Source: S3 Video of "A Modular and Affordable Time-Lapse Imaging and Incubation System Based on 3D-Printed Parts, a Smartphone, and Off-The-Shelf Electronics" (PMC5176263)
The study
The authors build a low-cost incubator and time-lapse system (ATLIS) that fits on a simple inverted microscope, and test it with cultured human cells.

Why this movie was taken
It tests the system, with its humidifying module and recirculating warm air (target 37 °C), on a culture sensitive to evaporation. Human embryonic kidney (HEK) cells were seeded in a PDMS microfluidic chip on poly-L-lysine-coated glass, left to attach overnight, then filmed in about 12 µl of HEPES-buffered medium with serum, without flow. No drug and no fluorescent marker are mentioned; this is transmitted light through a 20X phase objective and 10X eyepiece, photographed by a smartphone at the eyepiece. Single panel: a Y-shaped channel junction. The paper gives the lower channel as 250 µm wide, the upper ones as 125 µm, all 100 µm high. One image per minute for 4 h (240 frames, some apparently repeated); no clock or scale bar is visible in the frames supplied.

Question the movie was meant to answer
What do the cells and the medium-filled channels do over several hours in this incubator?

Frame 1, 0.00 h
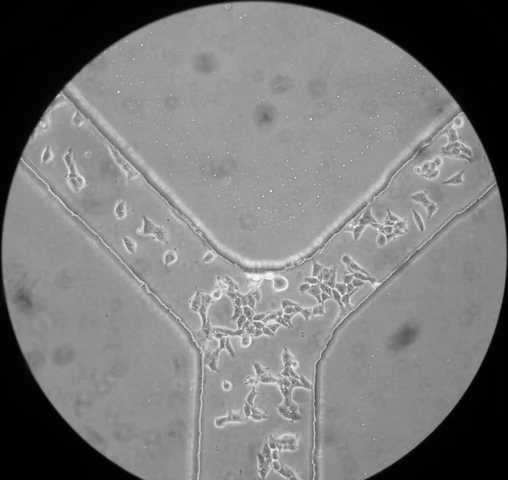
Human embryonic kidney cells are living here as a sparse adherent culture on the glass floor of a Y-shaped channel. Poly-L-lysine holds their negatively charged surfaces at first; integrins binding serum proteins and an actin cortex under tension then normally let them spread, while cadherins join neighbours into islands. With no flow, they depend on diffusion within about 12 µl of medium. HEPES holds the pH without added CO2, and PDMS lets oxygen in but also lets water vapour out. The experiment therefore probes whether humid, warm air prevents drying: evaporation would concentrate salts, draw water from the cells and eventually pull an air front into the channels.

At the start the culture looks well attached. Most cells are flat and angular, with pointed processes, and they form a branching network across the junction and islands in the lower channel, while the left arm holds mostly single or paired cells. A few rounded, phase-bright cells could be entering mitosis, poorly attached or dying; one frame cannot tell. The bright clump at the inner apex, beside a large round body, is probably debris or dying cells. No air–liquid meniscus crosses any arm, so the channels appear filled, and the cells show no widespread shrinkage or rounding.

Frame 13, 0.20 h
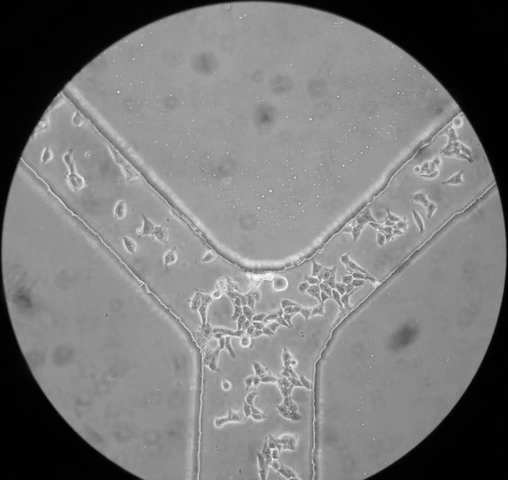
A cell at the left of the upper island in the lower channel is finishing division. At the start it is a two-lobed, knobbly body; the knobs vanish within about four minutes and two compact cells then lie side by side, with a pale line between them. In other mammalian cells, small blebs form at the poles during anaphase and relieve pressure while the actomyosin ring closes the equator [PMC8065111], so the knobs are probably polar blebs of late cytokinesis. By 0.20 h one daughter sends a fine process onto the glass, as expected when cortical tension relaxes and adhesions rebuild. The culture is therefore proliferating in the chip.

Most neighbours keep their connections across the junction, so cell-cell and cell-glass contacts outlast small edge movements. The round cells beneath the network and in the lower channel neither divide nor spread; mitosis, weak attachment and death remain possible for them. No air front has entered and the cells are not shrinking together, which argues against severe drying so far but cannot exclude a slight rise in osmolarity.

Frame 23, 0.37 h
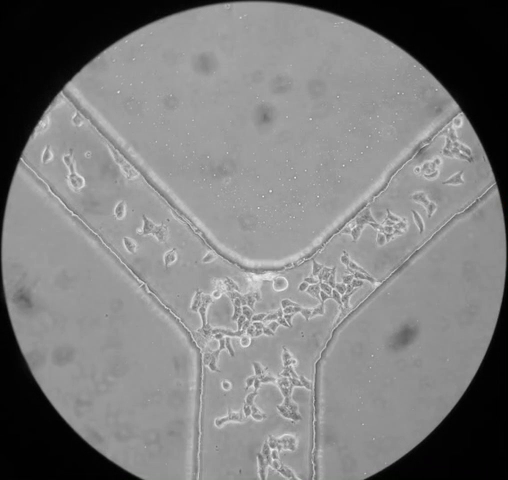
The two new daughter cells in the lower channel are spreading. Each stretches downward and sends out a fine process, and one tip now meets the upward-pointing tip of the crescent-shaped cell below, so the gap between them has nearly closed. Renewed actin-driven protrusion and integrin adhesion would explain this after cytokinesis; if the tips truly touch, cadherin contacts could stabilise the link, but phase contrast cannot show that.

Elsewhere, local protrusion and retraction dominate over net migration. In the small cluster near the outer end of the right arm, which has been lobed from the start, the lower curved cell draws in its thin process and the group becomes more compact, probably because cortical contraction overcomes adhesion there. The smooth, pale, rounded bulge at the left corner of the junction begins to narrow on its wall side, perhaps as a swollen or thick cell contracts.

The round cells beneath the network and in the lower channel have neither divided nor spread. Most neighbours remain flat and anchored, and the channels stay filled, so these changes look local rather than a shared osmotic response.

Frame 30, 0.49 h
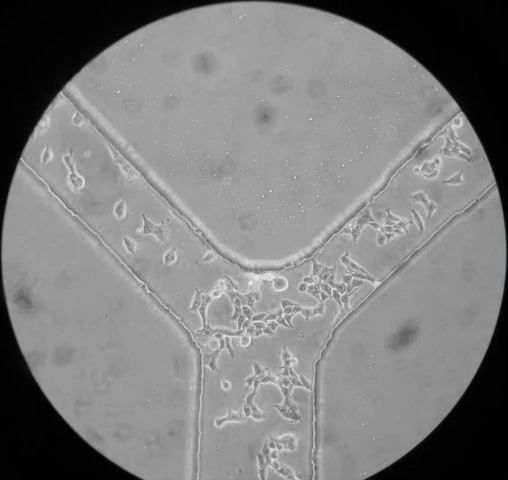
The cells keep exchanging protrusion for retraction at their free edges. Farther along the right arm, the compact cluster becomes more spiky and pushes one thin tip toward the neighbouring spindle-shaped cell, as expected if actin-driven protrusions are exploring the glass; a gap still separates them. At the left edge of the island where the right arm meets the junction, two blunt lobes keep their places, and a pale, thick-looking swelling has appeared just behind the upper one. It could be a local bulge of one cell or material lying over it; neither lobe divides.

At the left corner of the junction, the smooth pale bulge continues to draw in its wall-side edge, leaving flatter, granular cytoplasm beside the wall. Cortical contraction or loss of volume on that side would do this.

The small round cell in the lower channel now shows a short point and looks more like a teardrop. It may be gaining a foothold, although a retracting tether would look similar, so weak attachment now seems somewhat likelier than mitosis. The round cell beneath the network stays round. Different responses side by side, in channels that remain filled, fit local cell mechanics better than a shared osmotic stress.

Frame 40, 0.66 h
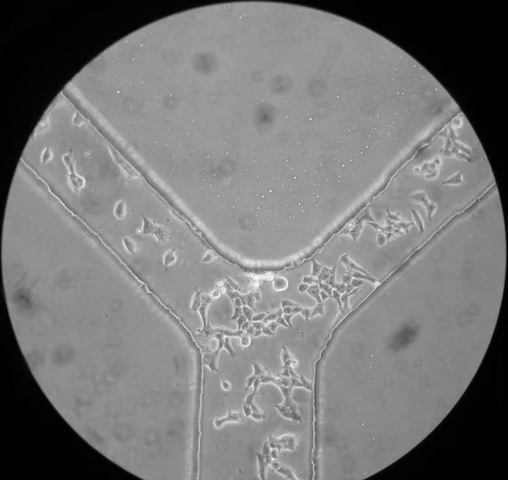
The cells are still reshaping their free edges while most stay in place. In the left arm, the angular pair changes most clearly: the side facing the junction becomes ragged, with several fine points that persist. Actin-driven protrusions could be probing the glass, or the margin could be retracting and leaving thin fibres at old adhesions; phase contrast cannot separate these. At the left end of the network, a broad cell narrows and elongates, probably under myosin tension, yet keeps its stalk to the wall-side cells, so that anchorage is holding.

The teardrop cell keeps its point without spreading, leaving foothold or tether unresolved. The pale bulge at the left corner also persists. Ordinary blebs usually retract within minutes, so a swollen or thickened cell now seems likelier than a single bleb. The round cell beneath the network has not divided. The channels remain filled, and the cells show no shared shrinkage suggesting severe drying.

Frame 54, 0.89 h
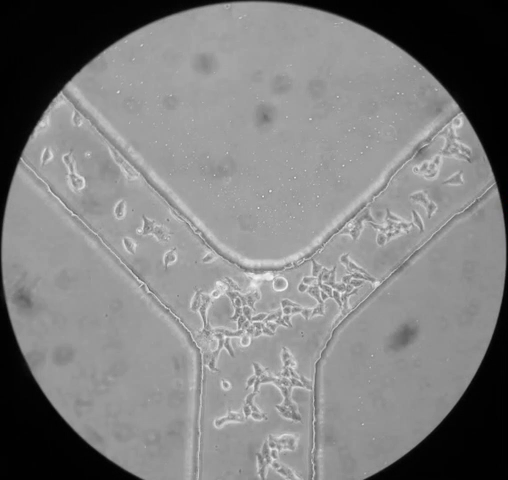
Neighbouring cells are now making new bridges. In the outer right-arm cluster, the outermost cell stretches from a round lobe into a pointed process that reaches the next group of cells, while the rest of the cluster stays lobed. Farther along the arm, the spiky cluster's leading tip reaches the spindle-shaped cell, whose side bulges slightly toward it. Actin-driven protrusion probably carries both processes across the bare glass; cadherin junctions could then hold them, but these cannot be seen here.

The two blunt lobes at the left edge of the junction island keep their shape without dividing. At the left corner, the pale bulge is narrower than at the start and now stands as a smooth upright oval, with granular cytoplasm between it and the wall; the cell below it narrows to a thin tail. The bulge therefore looks like a contracted, thick cell rather than one flattening, though swelling or degeneration remains possible.

The teardrop cell and the round cell beneath the network change little. New contacts in filled channels argue against progressive osmotic shrinkage.

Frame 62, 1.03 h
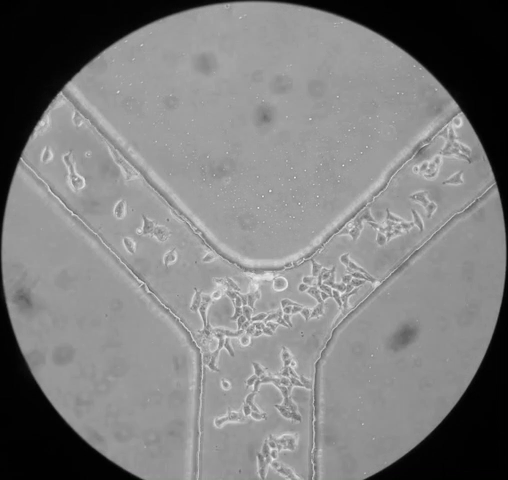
The right-arm cluster and the spindle-shaped cell are consolidating their new link. The spindle now has a short barb on the side facing the cluster, and the cluster's tip lies against it, so both cells seem to contribute. If cadherins engage there, actin from each side would pull on the same junction and hold the cells together; phase contrast shows only the matching shapes.

In the left arm, the cell of the angular pair that faces the junction keeps a ragged, granular body with fine points, while the area it covers hardly changes. Its edge is probably turning over adhesions without a net gain or loss of spreading. A small, round, bright body rides on the outer corner of its angular partner; it could be a bleb, a dead fragment or debris.

At the left corner, the pale bulge remains a smooth upright oval. The teardrop cell and the round cell beneath the network neither divide nor clearly spread. The channels remain filled after about an hour, without shared shrinkage.

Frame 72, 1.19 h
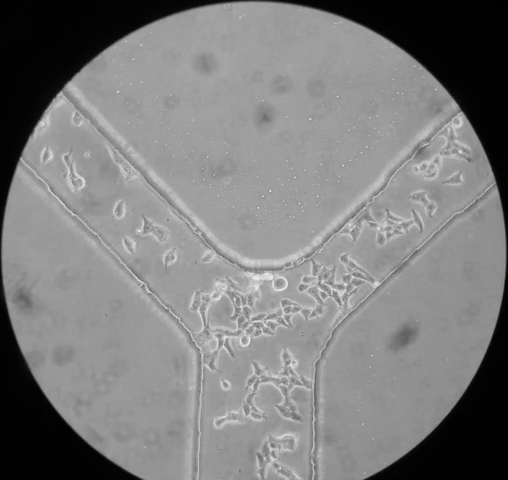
The link between the right-arm cluster and the spindle-shaped cell has become a short Y-shaped bridge, so the contact is lasting rather than a passing touch. Tension shared across it would explain why the spindle is drawn to a point there.

In the left arm, the cell facing the junction loses its fine points and lies as a smoother, broad band against its angular partner, probably as a lamella fills in between adhesions it never released.

At the outer mouth of that arm, loose bright material comes briefly into view near 1.10 h and again at about 1.15 to 1.18 h, then is gone by 1.19 h. Such minute-to-minute visits are much too quick for crawling HEK cells, so fluid in the unpumped chip is probably shifting it back and forth; what drives this cannot be seen.

The teardrop cell keeps its point and the pale bulge at the left corner persists. The round cell beneath the network is unchanged. The channels stay filled, without a shared drying response.

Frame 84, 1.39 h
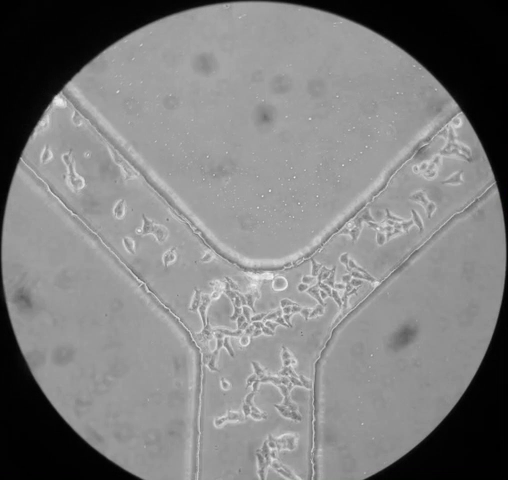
A cell in the middle of the island where the right arm meets the junction has drawn in from a long bar to a compact oval with a bright surround, over roughly the last ten minutes. Its neighbours stay spread, leaving a pale gap beneath it. Cortical tightening with loss of adhesion is what a cell does on entry to mitosis, though a reversible contraction would look the same at this stage.

At the outer end of the left arm, loose bright material, probably dead cells or debris, shows itself briefly near 1.24 h and comes back at about 1.36 h. Its repeated, sudden visits fit weak back-and-forth fluid movement in the unpumped chip, driven perhaps by reservoir levels, warming or evaporation. The attached cells beside it keep their positions, so any current is too weak to detach them.

In the left-arm pair, the cell facing the junction curves into a smooth hook against its partner. The teardrop cell keeps its point, now a little clearer, which slightly favours lasting attachment. No air front has entered, and the cells show no shared shrinkage.

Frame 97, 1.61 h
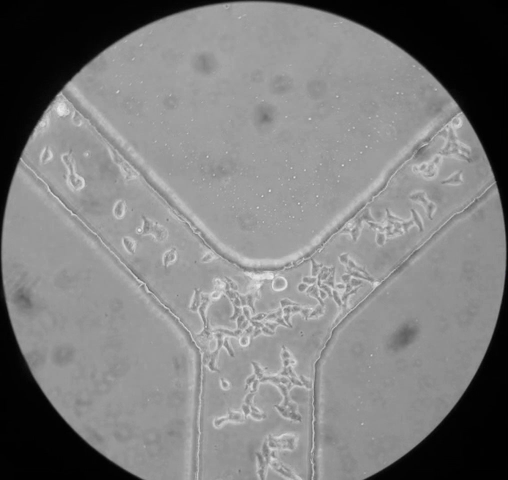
The oval cell in the island where the right arm meets the junction stays compact and bright-edged while its neighbours remain spread, so this is not a contraction lasting only a few minutes. Mitotic rounding is now a good candidate: condensed chromosomes and a stiff cortex would hold it in this shape until the spindle is ready. In the outer right-arm cluster, one cell also stands out as a dark, smooth oval.

The left-arm cell facing the junction opens from its hook into a low-contrast fan with a scalloped rim, still against its angular partner. Low phase contrast suggests a thin lamella, probably pushed out by branched actin and held by new adhesions. A neighbouring cell farther out loses its sharp tip and becomes a smooth oval, as cortical tension draws in a process.

The clump at the outer end of that arm shifts farther in with a quick step near 1.45 h, then wobbles from minute to minute, moving toward and away from the wall. Weak, reversing flow or a loose tether could do this. The attached cells nearby hold their places, and no air front enters.

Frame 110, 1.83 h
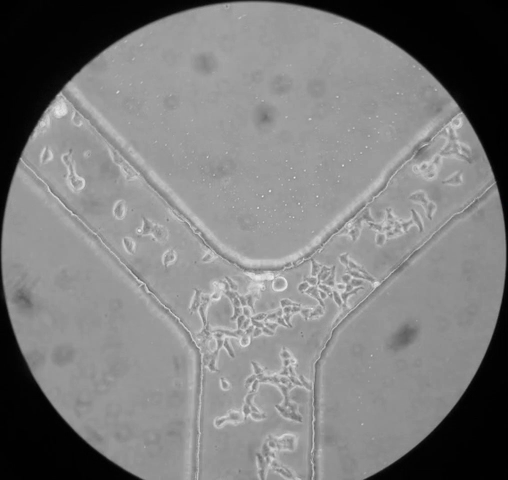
Cells are rounding at separate sites while their neighbours stay flat. The oval cell in the island where the right arm meets the junction has now kept its shape for about 25 minutes, and the dark oval in the outer right-arm cluster persists. In the left part of the network, a cell under a bright rim is also becoming more compact. Scattered rounding within otherwise spread cells fits individual entry into mitosis better than a response to the medium, though none has divided yet.

Around the island's oval cell, neighbours become more angular and radiate from a shared centre, as free edges spread while cell-cell contacts hold the middle. In the left arm, the fan-shaped cell facing the junction loses its smooth scalloped rim and becomes more ragged and granular, so its lamella was not stabilised.

The teardrop cell's thin point thickens into a broader taper, slightly favouring a foothold over a passive tether. A small sphere appears beside the bright clump at the inner apex, perhaps a loosened dead cell. The clump in the outer left arm turns in place. The channels remain filled, and nothing suggests shared shrinkage.

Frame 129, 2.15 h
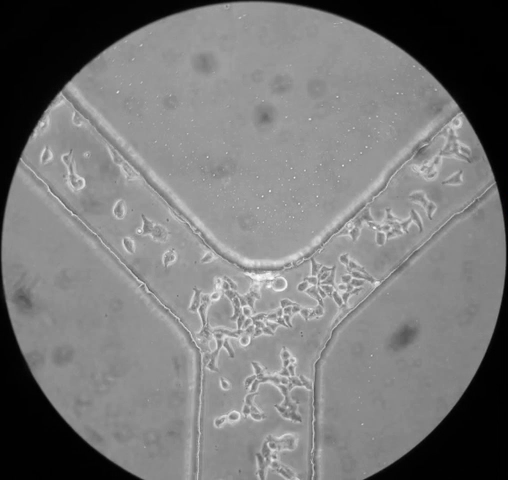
The dark oval cell in the outer right-arm cluster starts to divide. Over the last two or three minutes its smooth dark body turns into an oblique bar and then stretches until a second body appears beyond it. A cell that has stayed round and then elongates within minutes is behaving as in anaphase, when the spindle moves the chromosomes apart and the poles push outward.

Two more cells are rounded. In the left part of the network, one now shows a dark centre and a complete bright rim, and the oval cell in the junction island is unchanged. In the lower channel, the elongated pair at the left of the upper island draws into two compact bodies from about 1.93 h, and the one nearer the island becomes round and phase-bright by 2.15 h, as on entry to mitosis, although a reversible contraction is possible.

The loose clump in the outer left arm backs out toward the reservoir and is gone by about 1.93 h. A steady inward, evaporation-driven current alone would not explain this; small reversals could, as could a slipping tether. The attached cells nearby stay put, and the channels remain filled.

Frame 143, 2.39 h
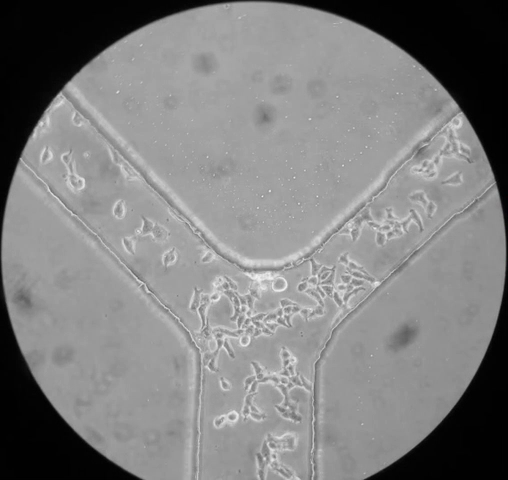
Two cells divide within these 15 minutes. In the outer right-arm cluster, the stretched cell separates into two dark bodies that move apart and settle as compact cells among the lobes. In the left part of the network, the rounded cell elongates from about 2.33 h and by 2.39 h shows two dark parts with a pale line between them. Rounding, quick elongation and a pale cleft in the middle are the signs of anaphase and cytokinesis, with an actomyosin ring closing between separated chromosomes.

In the lower channel, the recently rounded cell stays smooth and bright beside its compact neighbour, and the oval cell in the junction island also waits. Mitosis is now the leading explanation for both, since cells of the same look have just divided.

In the left arm, the cell near the outer wall broadens into a triangle, with one corner reaching toward the angular pair, probably through actin-driven protrusion and new adhesions. The small bright body on the angular cell changes shape but stays there. The channels remain filled, and the cells show no shared shrinkage.

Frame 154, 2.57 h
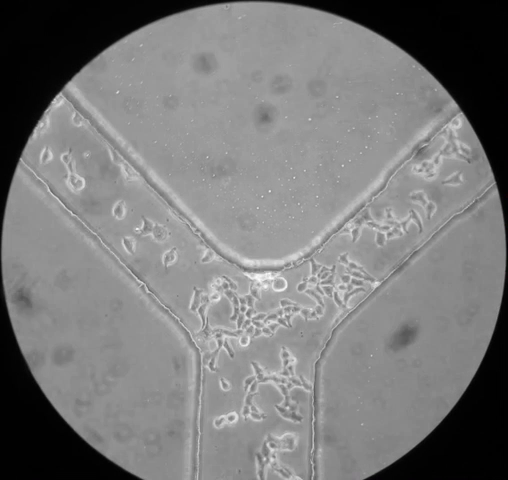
The network cell completes division: by about 2.49 h two compact, dark daughters sit side by side with a clear bright border between them, inside a network that keeps its connections. Neighbours hold the daughters in place, so a cell can divide here without breaking the sheet.

In the island where the right arm meets the junction, the dark centre of the long-rounded oval cell begins to flatten toward a narrow bar. That would fit chromosomes lined up at the metaphase plate, although phase contrast does not identify them. In the lower channel, the rounded cell stays bright beside its compact neighbour, without a furrow; it has now been round for more than half an hour, which mitosis allows.

In the left arm, the cell near the outer wall fluctuates but keeps its broad, triangular margin, so its latest spreading has lasted at least ten minutes. The small bright body beside the angular cell shifts outward from it. At the left end of the network, a narrowed cell keeps a thin curved tail toward the wall-side cells. The channels stay filled, with no shared shrinkage.

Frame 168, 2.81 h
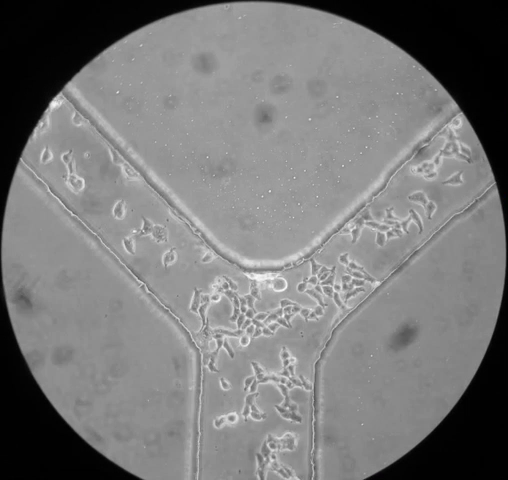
The long-rounded cell in the island where the right arm meets the junction divides. Its dark centre becomes a thin bar near 2.6 h, the bar parts at about 2.65 to 2.7 h, and by 2.77 h two dark daughters lie side by side with a bright border between them. It had been compact for about 75 minutes, then separated within ten. This is the expected order of mitosis: a slow wait while chromosomes attach to the spindle, followed by fast anaphase and cytokinesis.

The rounded cell in the lower channel stays smooth and bright after about 40 to 50 minutes without a furrow. Because the island cell waited longer before dividing, mitosis is now the likeliest reading for this cell too.

In the left arm, the cell near the outer wall draws in its broad corner and becomes more oval, and its partner facing the junction looks more granular. The small bright body beside the angular cell sits farther out and seems joined to it by a thin strand. Bright material flickers at the outer mouth of that arm from about 2.7 h. The channels stay filled, without shared shrinkage.

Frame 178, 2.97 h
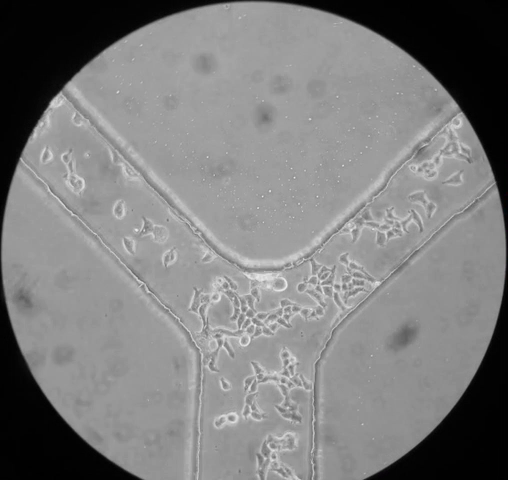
The new daughters in the junction island become darker and more sharply bordered, packed against their neighbours, as expected when daughter cells regain adhesion and their cortices relax after cytokinesis. They stay side by side, so cell-cell contacts keep the enlarged island together.

In the left arm, the cell facing the junction smooths its ragged, granular margin into a pale, rounded apron, still beside its angular partner. The covered area changes little, so this is a turnover of its edge rather than a large spread. The small bright body remains outside the angular cell on its thin strand.

In the lower channel, the rounded cell and its compact neighbour resemble a daughter pair, but they were separate bodies before the rounding. The cell has been round for about an hour, still within the wait shown by the island cell, so it is probably in mitosis; the absence of a furrow leaves prolonged contraction possible.

The channels remain filled. Division of some cells while others only rework their edges argues against a shared osmotic stress.

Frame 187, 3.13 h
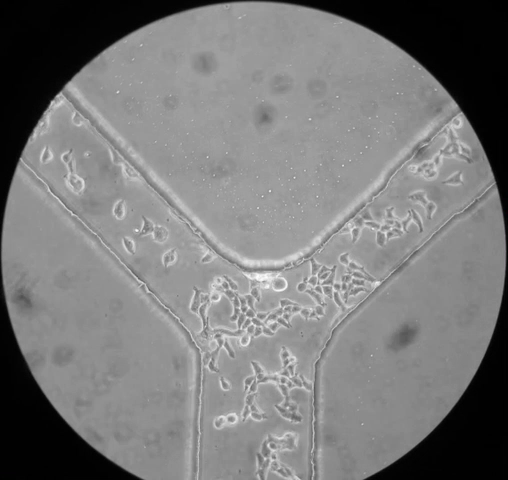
Most cells hold their places, and the main change is slow preparation rather than movement. In the lower channel, the long-rounded cell stays a smooth bright disc and its compact neighbour also looks rounder. They were separate before, so their resemblance to daughters is no evidence of division. The disc's steady outline, without blebs or fragments, fits a cell waiting in mitosis better than one dying.

In the left arm, the cell facing the junction stays broad and rounded against its angular partner, with only a slight gathering of its rim, so its latest apron has not collapsed.

At the left corner of the junction, the pale bulge becomes smaller, rounder and less bright inside, but its bright outline remains. A modest loss of height or volume could explain this, and a change confined to one cell is not the pattern expected of drying medium.

Beside the inner wall of the left arm, a faint, blurred streak becomes clearer. It is probably a body lying above the glass rather than a process of the attached cell below. The network keeps its connections, and the channels remain filled.

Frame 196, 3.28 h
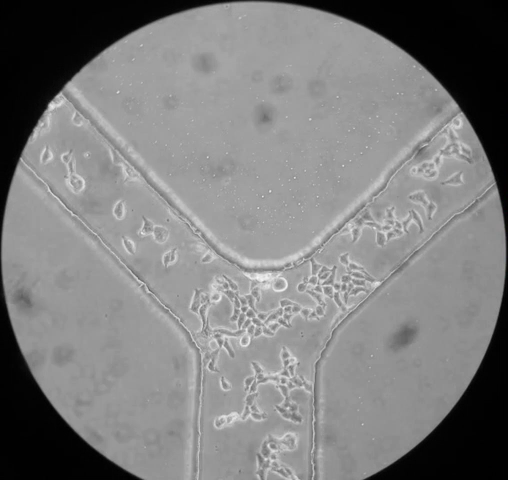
The long-rounded cell in the lower channel now divides. It stays a smooth disc until about 3.2 h, elongates toward the upper island within two to three minutes, and by 3.28 h has a small dark unit beside its compact neighbour and a paler, bulging unit on the island side. Rounding for about 75 minutes followed by quick elongation fits mitosis, as in the island cell before it: the spindle separates the chromosomes and an actomyosin ring pinches the cell between them. The pale bulging is probably polar blebbing, which is common in anaphase of other mammalian cells [PMC8065111]. Apoptotic blebbing is less likely but would be excluded only by two daughters that flatten.

In the left arm, the small bright body that lay outside the angular cell is drawn back against it in a few minutes, as if its thin strand shortened. Near the inner wall, a blurred, streaky body emerges beside the attached cell; its lack of focus suggests that it lies above the glass. The pale bulge at the left corner stays small and rounded.

Most neighbours hold their shapes and the channels stay filled, so the abrupt change is specific to one cell.

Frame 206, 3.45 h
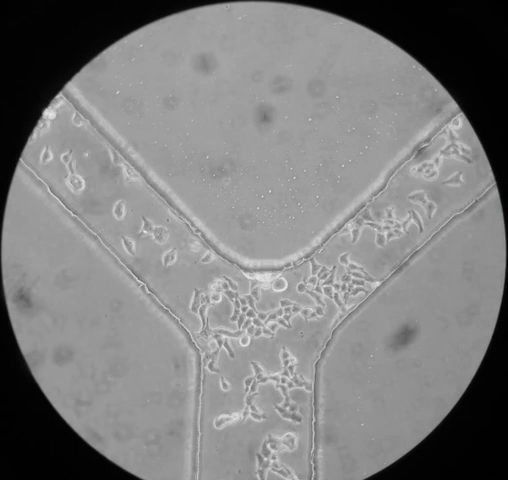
The two products of the lower-channel division remain visible while the cell lowers its height. A dark unit lies beside the compact neighbour, and on the island side a pale, ring-like bulge swells until about 3.35 h, then pulls back to a small bright sphere by 3.43 h. Blebs grow where the membrane leaves a weakened cortex and retract when actin and myosin rebuild beneath it, so this reversal favours late cytokinesis in a living cell over apoptotic breakup. The borders then blur as the pair begins to flatten, so the daughters become hard to count.

In the left-arm pair, the cell facing the junction stays a granular, rounded body against its partner. Near the inner wall, the blurred body becomes a rounded patch and draws away from the attached cell below it, still out of focus; it may be a loosely held cell or clump on the wall or above the glass.

A bright clump moves in at that arm's outer mouth near 3.36 h and then stays, much too fast for crawling; weak fluid movement probably carried it in. Attached cells nearby hold their places, and the channels remain filled.

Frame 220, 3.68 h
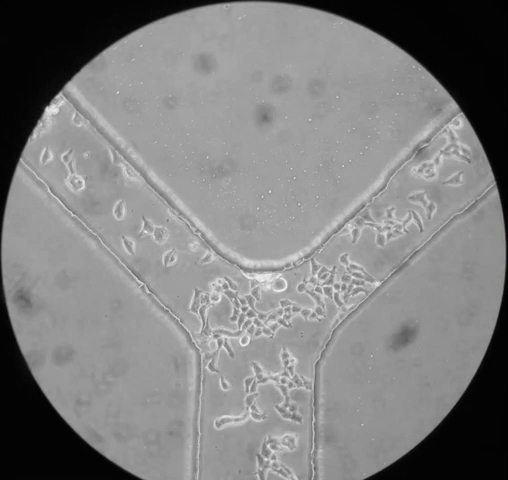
The lower-channel products flatten together, which favours a living cell re-spreading after division. By about 3.55 h the bright bleb is gone, and with the compact neighbour they form a smooth, slender, curved band that reaches the upper island and keeps that form to 3.68 h. Renewed integrin adhesion and relaxing cortical tension would explain this; an apoptotic cell would more often leave persistent bright fragments. Borders within the band are not visible, so the daughters cannot be followed separately.

In the lowest island, the large cell at the free end draws from a broad rectangle into a rounded body with a narrow neck. It could be entering mitosis or contracting reversibly, and one such change does not decide it.

Near the inner wall of the left arm, the out-of-focus body becomes more compact and drifts slowly outward, away from the attached cell below it. Its blur suggests that it lies above the glass. The clump at the outer mouth shifts slightly toward the inner wall, while attached cells hold their places. The channels remain filled, with no shared shrinkage.

